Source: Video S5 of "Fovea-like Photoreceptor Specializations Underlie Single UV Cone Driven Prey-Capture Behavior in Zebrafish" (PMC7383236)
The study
The authors ask how UV cones in different regions of the larval zebrafish retina respond to light, using in vivo two-photon imaging, anatomy, transcriptomics and modelling.

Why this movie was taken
To record from all UV cone terminals (pedicles, about 120) in one sagittal plane of the living eye at once. The larva, Tg(opn1sw1:SyGCaMP6f), 6-8 days old, is in agarose with eye movements blocked. The synaptic calcium sensor SyGCaMP6f (shown in grey, brighter when calcium is higher) is expressed in UV cone pedicles. UV light is held at a constant background and stepped darker (to zero) or brighter (to twice the background), with or without added red-green-blue (RGB) background light. Coloured bars at the right edge mark the flashes and the RGB light; the constant UV is not marked. The movie is an aligned average of 7 repeats. Scans took about 1 s each; the clock runs 0 to 78.848 s. Opening title is overlaid. Scale bar 100 µm. Eye orientation is not labelled in the two frames seen.

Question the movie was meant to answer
What is the calcium signal in UV cone pedicles around the eye, at background and during bright and dark UV flashes, with and without RGB light?

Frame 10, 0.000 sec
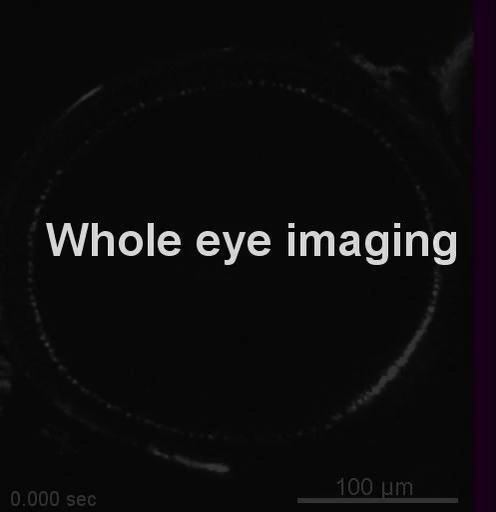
UV cones wrap around the larval eye, and their synaptic terminals, the pedicles, form the thin beaded ring in this section, each bead being roughly one terminal. In darkness a cone is depolarised, so voltage-gated calcium channels in its pedicle stay open and ribbon synapses release glutamate continuously onto bipolar and horizontal cells. Light absorbed by UV opsin closes cation channels in the outer segment and hyperpolarises the cone, so pedicle calcium and release fall. SyGCaMP6f should therefore brighten when UV steps to zero and dim when it doubles. The added RGB light tests whether longer wavelengths shift this calcium, for instance through horizontal-cell feedback from other cones.

The ring is already regionally uneven: along one arc the pedicles are brighter and so closely packed that they merge into a band, while elsewhere they are faint, separate dots. This arc is probably the ventro-temporal acute zone, or "strike zone", used for prey capture, though the eye's orientation is unlabelled. Higher resting calcium could explain its signal, but so could denser cones or more sensor per terminal; the flashes will help separate these. Because the title fade darkens this frame, only relative brightness is meaningful, and one frame cannot show a response. The patches outside the ring do not belong to the pedicle layer.

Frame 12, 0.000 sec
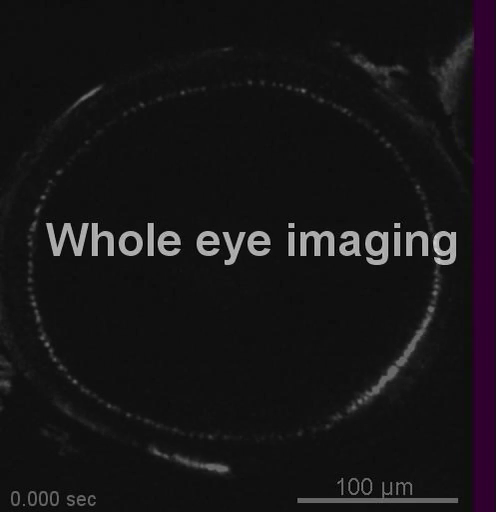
The UV cones show no calcium response here: the clock is still at 0.000 sec, and the pedicles brighten in step with the scale bar and the tissue outside the ring, as the title fade lifts. This is one calcium state seen more clearly, so it serves as a starting reference. A stimulus bar is already present, so it may not be the UV-only background.

The regional difference persists. Pedicles around most of the ring stay faint and separate, while those in the putative strike zone form a bright, thicker band, consistent with denser cones, larger terminals or both. Individual pedicles there also look brighter, so packing alone probably does not explain the signal; higher resting calcium or more sensor remain possible. The band's centre looks evenly bright, perhaps clipped by the display, which could hide a further calcium rise when UV steps to zero.

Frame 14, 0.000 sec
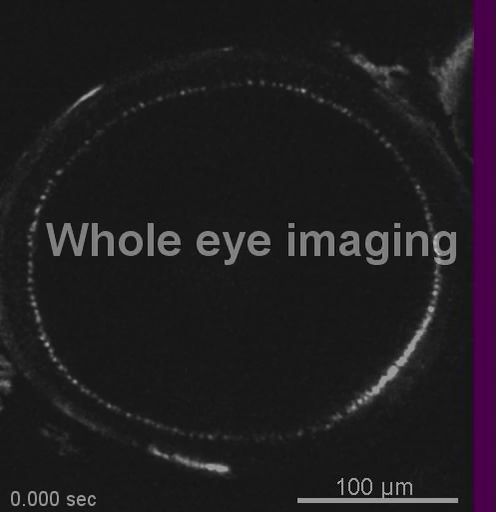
The UV cones are still in the same calcium state: the clock has not advanced, and pedicles all around the ring brighten together with the tissue outside it and the stimulus bar as the fade lifts. Neither the brighter pedicles nor the brighter bar is therefore a calcium rise or the start of a flash.

The putative strike zone has graded edges. On one flank its pedicles go from separate beads to a merged band over a few tens of micrometres, and on the other they thin into faint, scattered dots. This suggests that cone density, terminal size or resting calcium changes progressively across the retina, though a still image cannot say which. The band's centre stays a flat plateau even while dimmed, which strengthens the suspicion that it was clipped before the fade. Calcium rises may therefore be easier to see in the unclipped pedicles along its flanks.

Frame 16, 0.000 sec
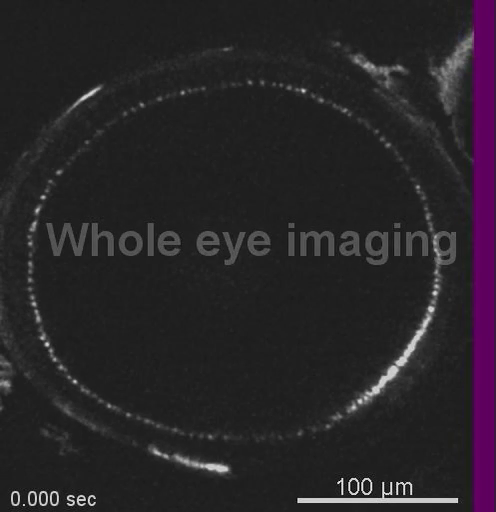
The UV cones are still held at the same moment of the recording: the clock reads 0.000 sec, and pedicles, outer tissue and stimulus bar all brighten together as the title clears. No calcium response can be read from this interval.

The clearer view does support the sensor's cell specificity. The inner retina enclosed by the ring stays dark, as expected if only UV cones make SyGCaMP6f and its synaptic tag concentrates it in their pedicles. A faint haze lies just outside the putative strike-zone band, on the side where the cone bodies and outer segments sit. It could be a little sensor left in those cell bodies, or out-of-focus light from the bright terminals. Neighbouring pedicles along the band's flanks differ in brightness even at similar spacing, so terminals probably vary in sensor content, resting calcium or how well the plane cuts through them. Each pedicle will therefore need to be compared with its own baseline.

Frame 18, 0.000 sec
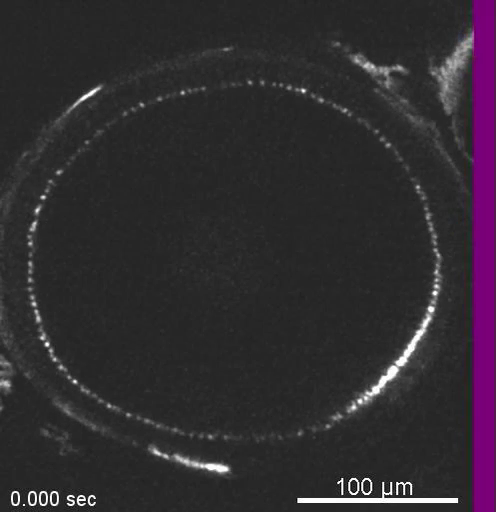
The UV cones show no calcium change here: the clock still reads 0.000 sec, and the last of the title fade lifts pedicles, outer tissue and stimulus bar together. With the title gone, the whole ring can now serve as the reference for the flashes, though it is still unclear which light condition it represents.

Pedicles at the centre of the putative strike-zone band now reach the same full white as the scale bar, so the display is almost certainly clipping them. A calcium rise when UV steps to zero could be hidden there, while a fall when UV doubles would show only if large enough to bring them below that ceiling.

The space inside the ring is not completely dark, as I said earlier: a very faint speckle lies near its middle. It is too diffuse and far from the pedicles to be cone terminals, and is probably lens autofluorescence or detector noise.

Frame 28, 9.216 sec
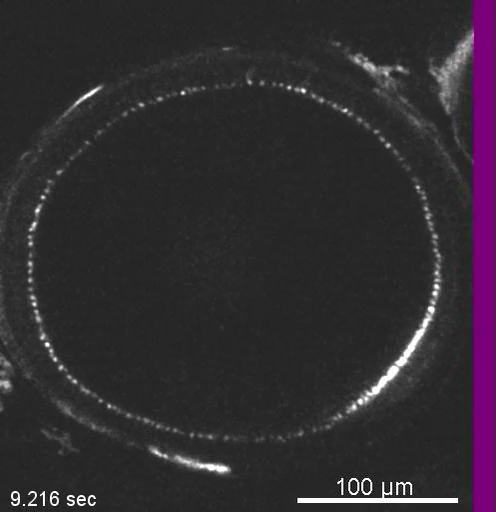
UV cones hold their pedicle calcium close to steady over these first 9 s. No abrupt synchronous jump or drop runs around the ring, and the stimulus bar does not change. The bar therefore marks a sustained light condition or a flash outlasting this interval, and with no transition there is no response to read. At steady light, cones settle to a constant calcium level and keep releasing glutamate tonically.

A small slow rise runs through the upper arc and on toward the strike zone: after the first second its pedicles gain about 10-15%, while those on the flank opposite the strike zone stay flat. Slow adaptation, with calcium recovering in the most light-responsive terminals, could do this. A thin stalk, probably the axon of one cone, also brightens above a pedicle at the top. The outer tissue stays in register and keeps its brightness within about 1-2%, so a plane shift is a weaker explanation than I would expect for a single-cell change. The strike-zone band stays clipped, so small changes at its centre would be hidden.

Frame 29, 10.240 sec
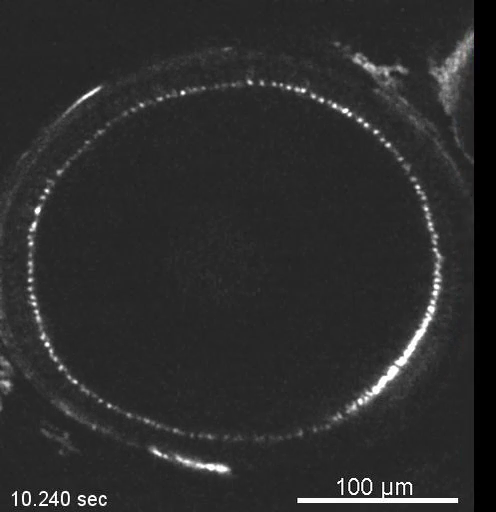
UV cones around the upper half of the ring raise their pedicle calcium within about one scan of the bar switching off. Terminals in the upper arc gain some 65-75%, and those on the flank opposite the strike zone about a quarter, while the outer tissue beside them does not brighten, which argues against a general gain change. Less UV would explain this: with less opsin activation, outer-segment channels reopen, the cones depolarise, and calcium enters their pedicles, probably increasing glutamate release. UV may have fallen to zero, or back to background after a bright flash; the bar alone does not settle which.

The response is uneven. Terminals along the bottom of the ring rise by less than a tenth, barely more than their scan-to-scan flicker, and the clipped centre of the strike zone cannot be judged, although its unclipped upper flank rises too. This could reflect regional sensitivity, or a light step that reached the lower rows of the scan late. The stalk seen earlier is still visible, so its cone stays in the plane.

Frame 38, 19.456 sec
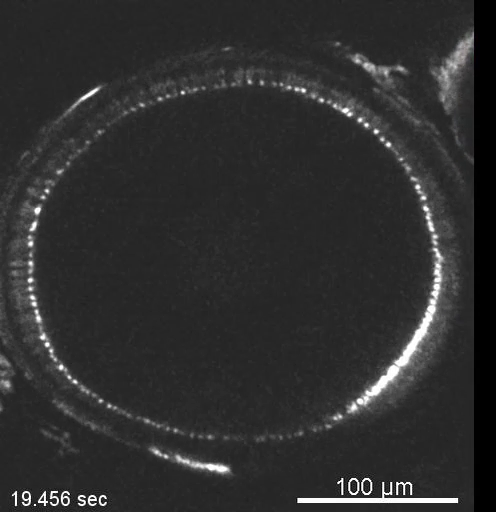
The UV cones now show a slower calcium rise in their cell bodies, following the faster rise in their pedicles. With no stimulus bar present, a faint layer just outside the terminals brightens from about 11-12 s and reaches half its final level only at 14-15 s. It levels off by about 17 s in the upper arc, but keeps climbing to the end of the interval beside the strike zone. Its fine radial stripes suit the packed cell bodies, where some SyGCaMP6f probably remains outside the synapse. Pedicles go on rising for a few scans and then stay high, at about twice their opening level in the upper arc, and the strike-zone band merges further along its flanks.

This fits sustained depolarisation under reduced UV: calcium probably enters quickly at the synapse but builds up slowly in the larger, less channel-rich soma, by local entry, store release or diffusion. Steady outer tissue argues against a gain change or plane shift. The layer also brightens beside faint pedicles at the top, so the haze I noted earlier is probably not just out-of-focus terminal light. Cones along the bottom show almost no somatic signal, suggesting less sensor or a weaker response there. A dark step is the likelier cause, though the UV level is not yet certain.

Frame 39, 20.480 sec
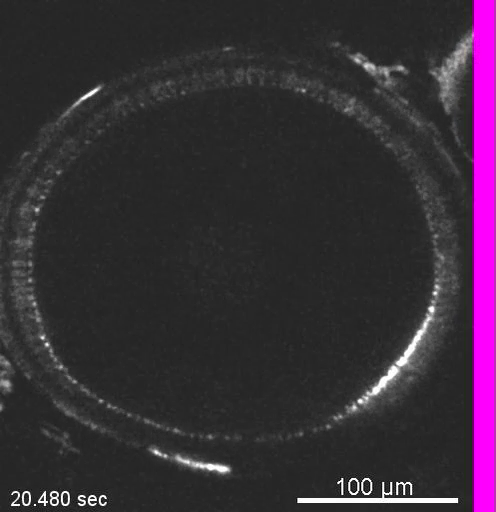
UV cones in the upper arc lose about two thirds of their pedicle calcium within one scan of the bar returning, now at about twice the intensity it had during the opening seconds. The terminals fall not just to their opening level but well below it. UV has therefore probably gone from darkness to double the background: outer-segment channels close, the cones hyperpolarise, and pedicle calcium channels shut, so calcium is cleared and glutamate release probably drops. Bright beads fade almost into the cell-body layer, while outer tissue stays steady, arguing against a gain change.

This orders the three states: the opening bar was the UV background with intermediate calcium, the unmarked interval was the dark step with the highest, and the full bar is the bright step.

The first-scan fall weakens toward the bottom of the ring, where faint pedicles lose a bit less than a third. The strike-zone band thins along its upper flank, but its centre still looks clipped. Regional differences could explain this, as could flash timing within the scan. The cell-body layer persists, so somatic calcium is probably slower to clear, or part of its signal is calcium-independent.

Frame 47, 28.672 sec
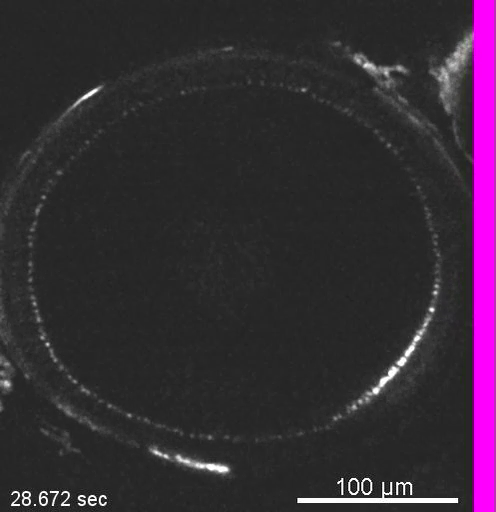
The UV cones clear calcium from their cell bodies well after it falls in their pedicles. The cell-body layer is still bright for the first second or so, has lost half its rise by about 22 s and is nearly gone by about 25 s, while the bar and outer tissue stay steady. GCaMP6f's own decay usually takes under a second, so this lag probably reflects slow calcium pumping or buffering in the soma. The near-complete loss makes the calcium-independent component I suggested small, except perhaps for weak haze beside the strike zone.

Pedicles complete most of their fall by the second scan of bright UV, the bottom ones included, and then hold low. They settle at about a third of their opening signal in the upper arc and about half on the flank opposite the strike zone and along the bottom, so doubled UV suppresses calcium clearly below the background state. Upper-arc terminals re-emerge as discrete beads, but only because the somatic layer fades: their own signal does not recover, so there is no visible adaptation. Strike-zone terminals separate more clearly, though the brightest remain clipped, so their true change is uncertain.

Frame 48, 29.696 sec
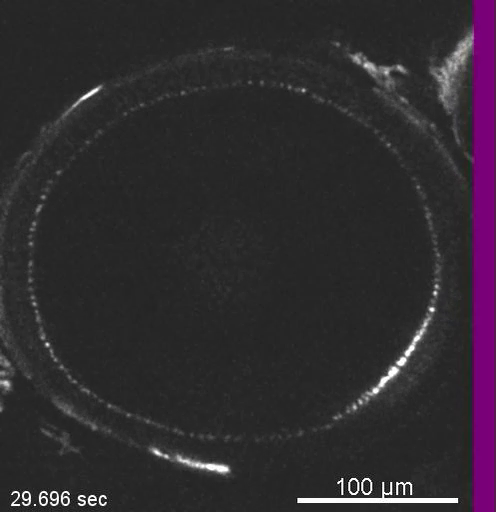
UV cones at the top of the ring regain a little pedicle calcium within one scan as the stimulus bar drops back to its opening, half-intensity level. Terminals in the upper arc stand out slightly more, and some faint gaps between beads fill in, while the outer tissue keeps nearly the same brightness. This is probably partial relief from brighter UV: some outer-segment channels reopen, the cones depolarise slightly, and calcium re-enters at the synapse. The change is much smaller than when the bar first vanished, and single-bead differences could still be noise.

Terminals on the flank opposite the strike zone have hardly moved, and those along the bottom not at all. At each earlier step too the upper terminals changed most in the first scan and the bottom ones least, whether calcium rose or fell. That order suits a light step arriving partway through a scan that reaches the top late, although faster upper cones remain possible.

Cell bodies stay dim, as expected if somatic calcium lags or the step is too weak to raise it. The brightest strike-zone terminals remain clipped, so a rise there cannot be judged.

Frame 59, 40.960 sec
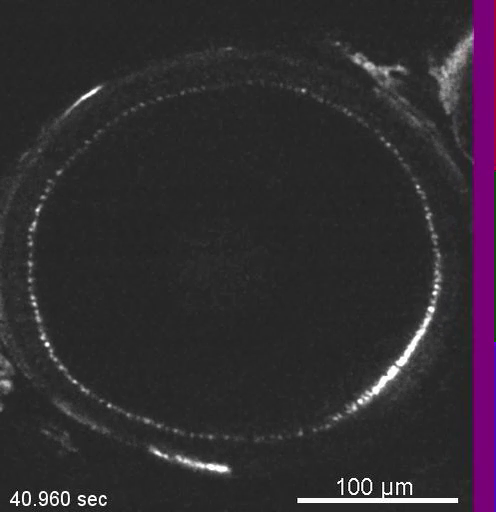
UV cones around the whole ring refill their pedicles with calcium as UV returns to background: most of the rise is done about two scans after the bar halves, and the rest follows by about 34 s. They reach close to their opening level, a little under it at the top. Faint beads brighten and strike-zone terminals merge along their flanks while outer tissue stays steady. Some outer-segment channels have reopened, and calcium entry balances extrusion, sustaining tonic glutamate release. Haze beside the strike zone rises modestly, but no strong cell-body layer appears, consistent with weaker depolarisation than in the dark.

At 39.936 sec thin red, green and blue marks appear, and upper terminals lose calcium at once. By 40.960 sec those at the top and in the upper arc have fallen to about half their plateau. The flank opposite the strike zone drops by roughly a sixth, and the bottom and strike zone change little, though the latter is clipped. Outer tissue neither dims nor moves, so a plane shift is unlikely. Horizontal-cell feedback from other cones would be expected to raise UV-cone calcium, so the RGB light is probably hyperpolarising these cones more directly, for example through weak UV-opsin absorption.

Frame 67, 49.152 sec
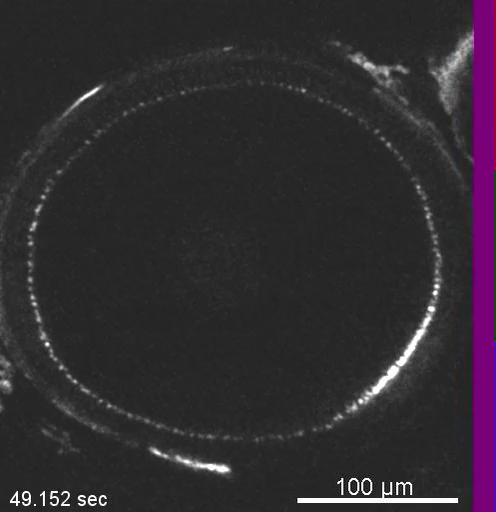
UV cones settle into a new, lower calcium state in the upper retina through about 8 s of added RGB light. Terminals at the top and in the upper arc stay near half their level before RGB, without recovering or falling further, and those on the flank opposite the strike zone stay about 15% down. Bottom terminals keep close to their former level. The stimulus marks do not change, and individual beads only flicker from scan to scan. The cones probably balance calcium entry against extrusion at this reduced level, so tonic glutamate release should be lower in the upper arc.

The loss is sustained and regional, while outer tissue holds its brightness and register, so neither bleaching nor a plane shift explains it well. UV cones in other work show only weak long-wavelength opponency through horizontal cells (PMC8669161), and that would raise calcium; the fall here suggests that direct RGB drive of UV opsin wins. The upper cones may be more sensitive, or may simply receive more of the RGB light.

The cell-body layer stays faint, arguing against strong depolarisation. Strike-zone terminals remain clipped, so modest RGB modulation could be hidden there. The next UV steps will test whether RGB changes the response size.

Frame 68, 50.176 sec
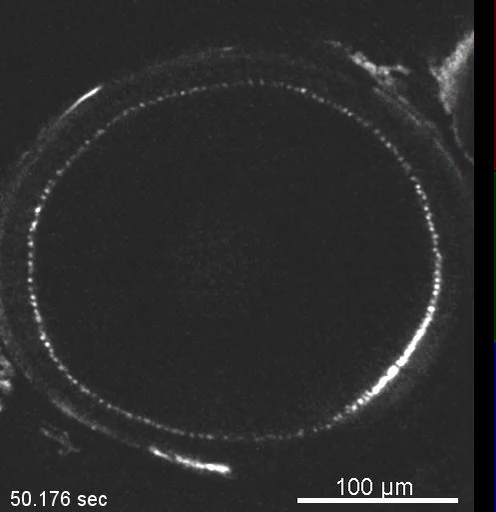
UV cones admit calcium into their pedicles within one scan as the UV bar vanishes and the thin RGB marks stay on. Terminals brighten along the top, down the arc toward the strike zone and on the opposite flank. The outer tissue does not brighten with them, which argues against a gain change. As in the first dark step, outer-segment channels probably reopen and depolarise the cones, raising synaptic calcium and glutamate release even with RGB light present.

The upper terminals start from the lower level imposed by RGB, and this first scan lifts those at the top and upper right only to about two thirds of their opening background. The first scan of the earlier dark step took them well above it. RGB suppression therefore still holds them down, while terminals nearer the strike zone rise above background.

The cell-body layer is still faint, matching the somatic lag seen in the first dark period. Bottom terminals have not yet changed, as in the first scan of earlier steps, and the strike-zone centre stays clipped.

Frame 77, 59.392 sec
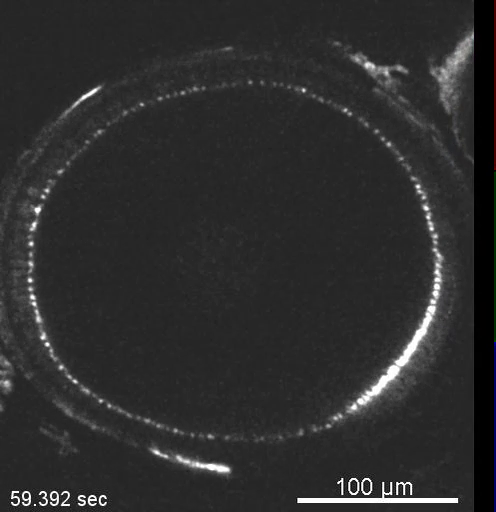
UV cones sustain a dark response under RGB light, but RGB greatly reduces it in the upper retina. Pedicles at the top and upper right level off near their opening background, where the first dark step took them to about twice it. Terminals toward the strike zone still nearly double, and the bottom ones rise about as modestly as before. Steady outer tissue argues against a gain change. For the upper cones, RGB light thus acts much like a background of UV that never switches off. Direct drive of UV opsin would do this, though horizontal-cell input cannot be excluded.

Calcium also builds up in the cell bodies after the pedicle rise, and keeps climbing until about 58-59 s. The layer outside the strike-zone terminals brightens, and fine radial stripes emerge beside the opposite flank, repeating the fast-synapse, slow-soma sequence. At the top, where the first dark step gave a strong layer, almost none appears now. A fixed lack of sensor cannot explain that, so the upper somata are probably not depolarised enough to load.

Bottom somata stay nearly dark, as before. The strike-zone terminals remain clipped, but their unclipped cell-body layer confirms that these cones respond to darkness.

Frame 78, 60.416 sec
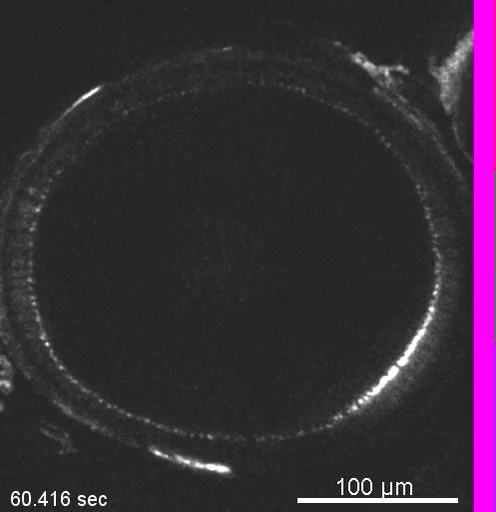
UV cones shut off calcium entry into their pedicles within one scan of the full UV bar returning, now with RGB light still on. Terminals at the top and down the upper arc nearly vanish and both flanks dim, while outer tissue holds steady, so neither a gain change nor bleaching explains the fall. UV opsin probably closes outer-segment channels again, hyperpolarising the cones and cutting glutamate release. Upper terminals reach nearly the same low level as in the first bright flash, but from a dark level less than half as high, so their swing is much smaller. RGB has mainly removed the upper part of their range.

Cell bodies keep their calcium: radial stripes persist on the flank opposite the strike zone, where the layer now rivals its terminals, repeating the somatic lag. Upper cell bodies had little to lose.

The strike-zone band thins and a dark gap opens within it, showing that some terminals there also lose calcium, although many stay clipped. Bottom terminals dim by about a quarter in this first scan. As in the first bright flash, this could reflect regional sensitivity, their low starting signal or scan timing.

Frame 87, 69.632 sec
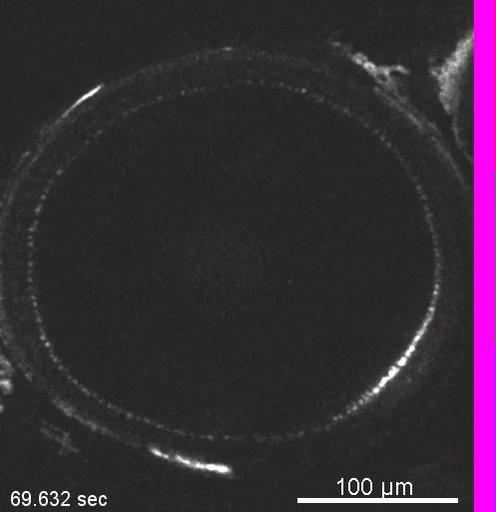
UV cones finish most of their pedicle calcium loss by the second scan of bright UV, including the opposite flank and the bottom terminals that lagged in the first. Their early shortfall therefore fits scan timing. The strike zone is the exception: its band breaks into separate beads only by about 63.5 s, and unclipped terminals on its lower flank take about four scans. These cones may clear a larger calcium load more slowly or hyperpolarise more gradually. A sensor near saturation, or display clipping, would also delay the visible fall.

The opposite flank seems to go on dimming for several seconds, but much of that is its cell-body haze fading around the terminals; the beads themselves lose little more.

The cell-body layer fades over roughly 3-5 s to a weak haze beside the strike zone, repeating the somatic lag of the first bright flash. RGB light therefore does not visibly prevent calcium clearance from either compartment.

Upper-arc terminals stay low, and no ring-wide rebound appears while the UV bar stays on, so glutamate release probably stays reduced. Strike-zone terminals remain brightest even now, so sensor content or residual calcium may be higher there.

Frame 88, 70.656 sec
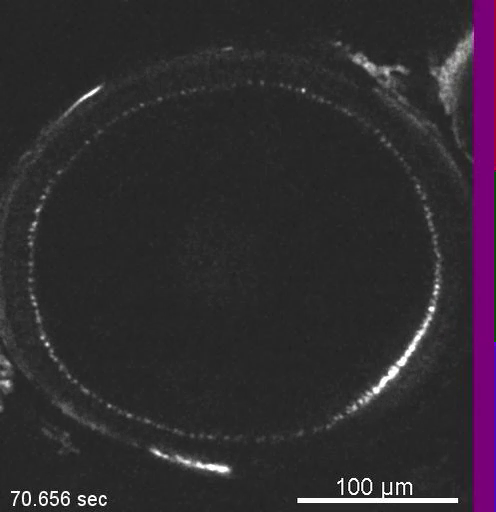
UV cones let calcium back into their pedicles within one scan as the UV bar falls from full to half, with the RGB marks still on. Terminals brighten along the upper arc, down to the strike zone and on the opposite flank, while the outer tissue stays about as bright, so a gain change is unlikely. At the strike zone's upper edge, beads below the display ceiling also brighten, showing that some of these cones respond too. Returning to background UV probably reopens some outer-segment channels, partly depolarising the cones and restoring tonic glutamate release.

RGB light does not prevent this recovery. More of it shows in this first scan than in the first scan without RGB, but a small difference in when the light stepped within the scan would do the same, so RGB need not speed it.

Cell bodies stay dim, in keeping with their lag and with only partial depolarisation. Bottom terminals are also rising, by a share of their opening signal similar to that at the top, so their small visible change mostly reflects how faint they are.

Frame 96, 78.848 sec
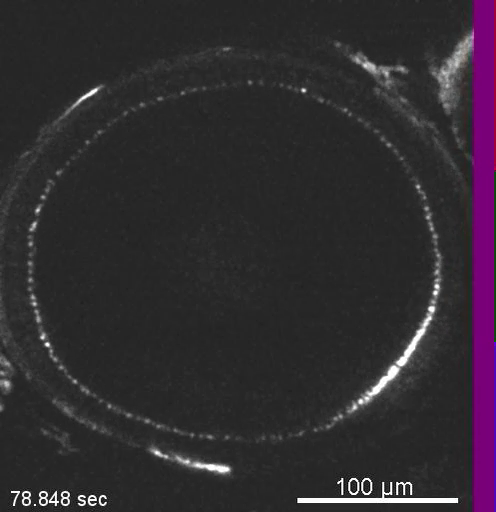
UV cones settle into a plateau at background UV with RGB light still on, but the recovery is complete only in part of the ring. Terminals along the bottom and toward the strike zone return to about 90% or more of their opening signal. Those on the opposite flank reach about 80%, and those at the top and upper right only about 55%, close to their level under RGB before the UV steps. Strike-zone pedicles brighten over the first one to three scans until beads along the band merge. From about 74 s most terminals change little beyond scan-to-scan flicker, and outer tissue shows no matching rise. Reopened outer-segment channels probably bring calcium entry back into balance with extrusion, with RGB holding the upper cones at a lower balance.

The cell-body haze beside the strike zone rises only modestly, without the strong layer seen in UV darkness. That again suggests an intermediate depolarisation.

UV level drives pedicle calcium in both conditions, but RGB clearly lowers it in the upper arc. Bleaching fits poorly, since the rest of the ring comes back. Clipping still hides the strike zone's true amplitude.

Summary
UV cones release glutamate tonically, and UV sets the rate: darkness depolarises them and admits pedicle calcium, while brighter UV hyperpolarises them and shuts it off. SyGCaMP6f shows this around the ring. The half-intensity bar marks background UV, no bar the dark step and the full bar the bright step. Pedicle calcium was nearly steady to 9.216 s, rose within a scan in UV darkness (10.240 s), fell below background with doubled UV (20.480 s) and recovered by about 34 s. RGB light was added at 39.936 s and stayed on. It at once cut calcium in the upper arc to about half, and less or not at all elsewhere. The cones then repeated the rise in darkness (50.176-59.392 s), the fall in bright UV (60.416-69.632 s) and recovery (70.656-78.848 s), but the upper arc reached only about its opening background in darkness. Cell bodies followed more slowly, brightening over seconds in darkness and dimming over seconds in bright UV. Pedicles in the putative strike zone stayed brightest and most crowded.

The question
Largely answered outside the clipped band. Pedicle calcium is intermediate at background, highest in UV darkness and lowest in bright UV, with or without RGB. Without RGB, upper-arc pedicles about double in darkness and fall to about a third in bright UV; bottom ones rise only about 15% in darkness but fall by about 40%. RGB lowers upper-arc calcium at background to about half and its dark level from about twice the opening background to about equal to it, while hardly changing the bright-UV floor. The opposite flank loses about 15% at background, the bottom little. True regional baseline remains unsettled because brightness mixes calcium with sensor content and cone density, strike-zone pixels clip, and eye orientation is unlabelled. Light timing within a scan also blurs speed comparisons.

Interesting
1. RGB lowers UV-cone calcium regionally (39.936 s onward) and almost abolishes the dark somatic signal at the top (59.392 s versus 19.456 s). I am confident of the change, since outer tissue stays still and steady, but not of its cause. Horizontal-cell opponency, weak in UV cones (PMC8669161), would raise calcium, so RGB probably drives UV opsin directly, or lights that part of the eye more. RGB was never switched off here: test its reversal, randomise order, use single wavelengths and block horizontal-cell feedback.

2. Cell bodies gain calcium seconds after their pedicles in darkness, and lose it late (19.456, 28.672, 59.392 s). Separate somatic calcium handling is likely; in salamander cones, store-operated entry in the cell body is slower than voltage-gated entry (PMC2725299). I am fairly sure of the lag, not its cause. Faster scans of soma and pedicle together, with store release or calcium channels blocked, would test it.

3. Strike-zone terminals take several scans to dim in bright UV (60.416-63.5 s), while most others need about two. Slower clearance or hyperpolarisation could prolong release there. Low to moderate confidence, since clipping, sensor saturation and somatic haze could mimic it. Unclipped fast recordings, a lower-affinity sensor and a glutamate sensor would help.

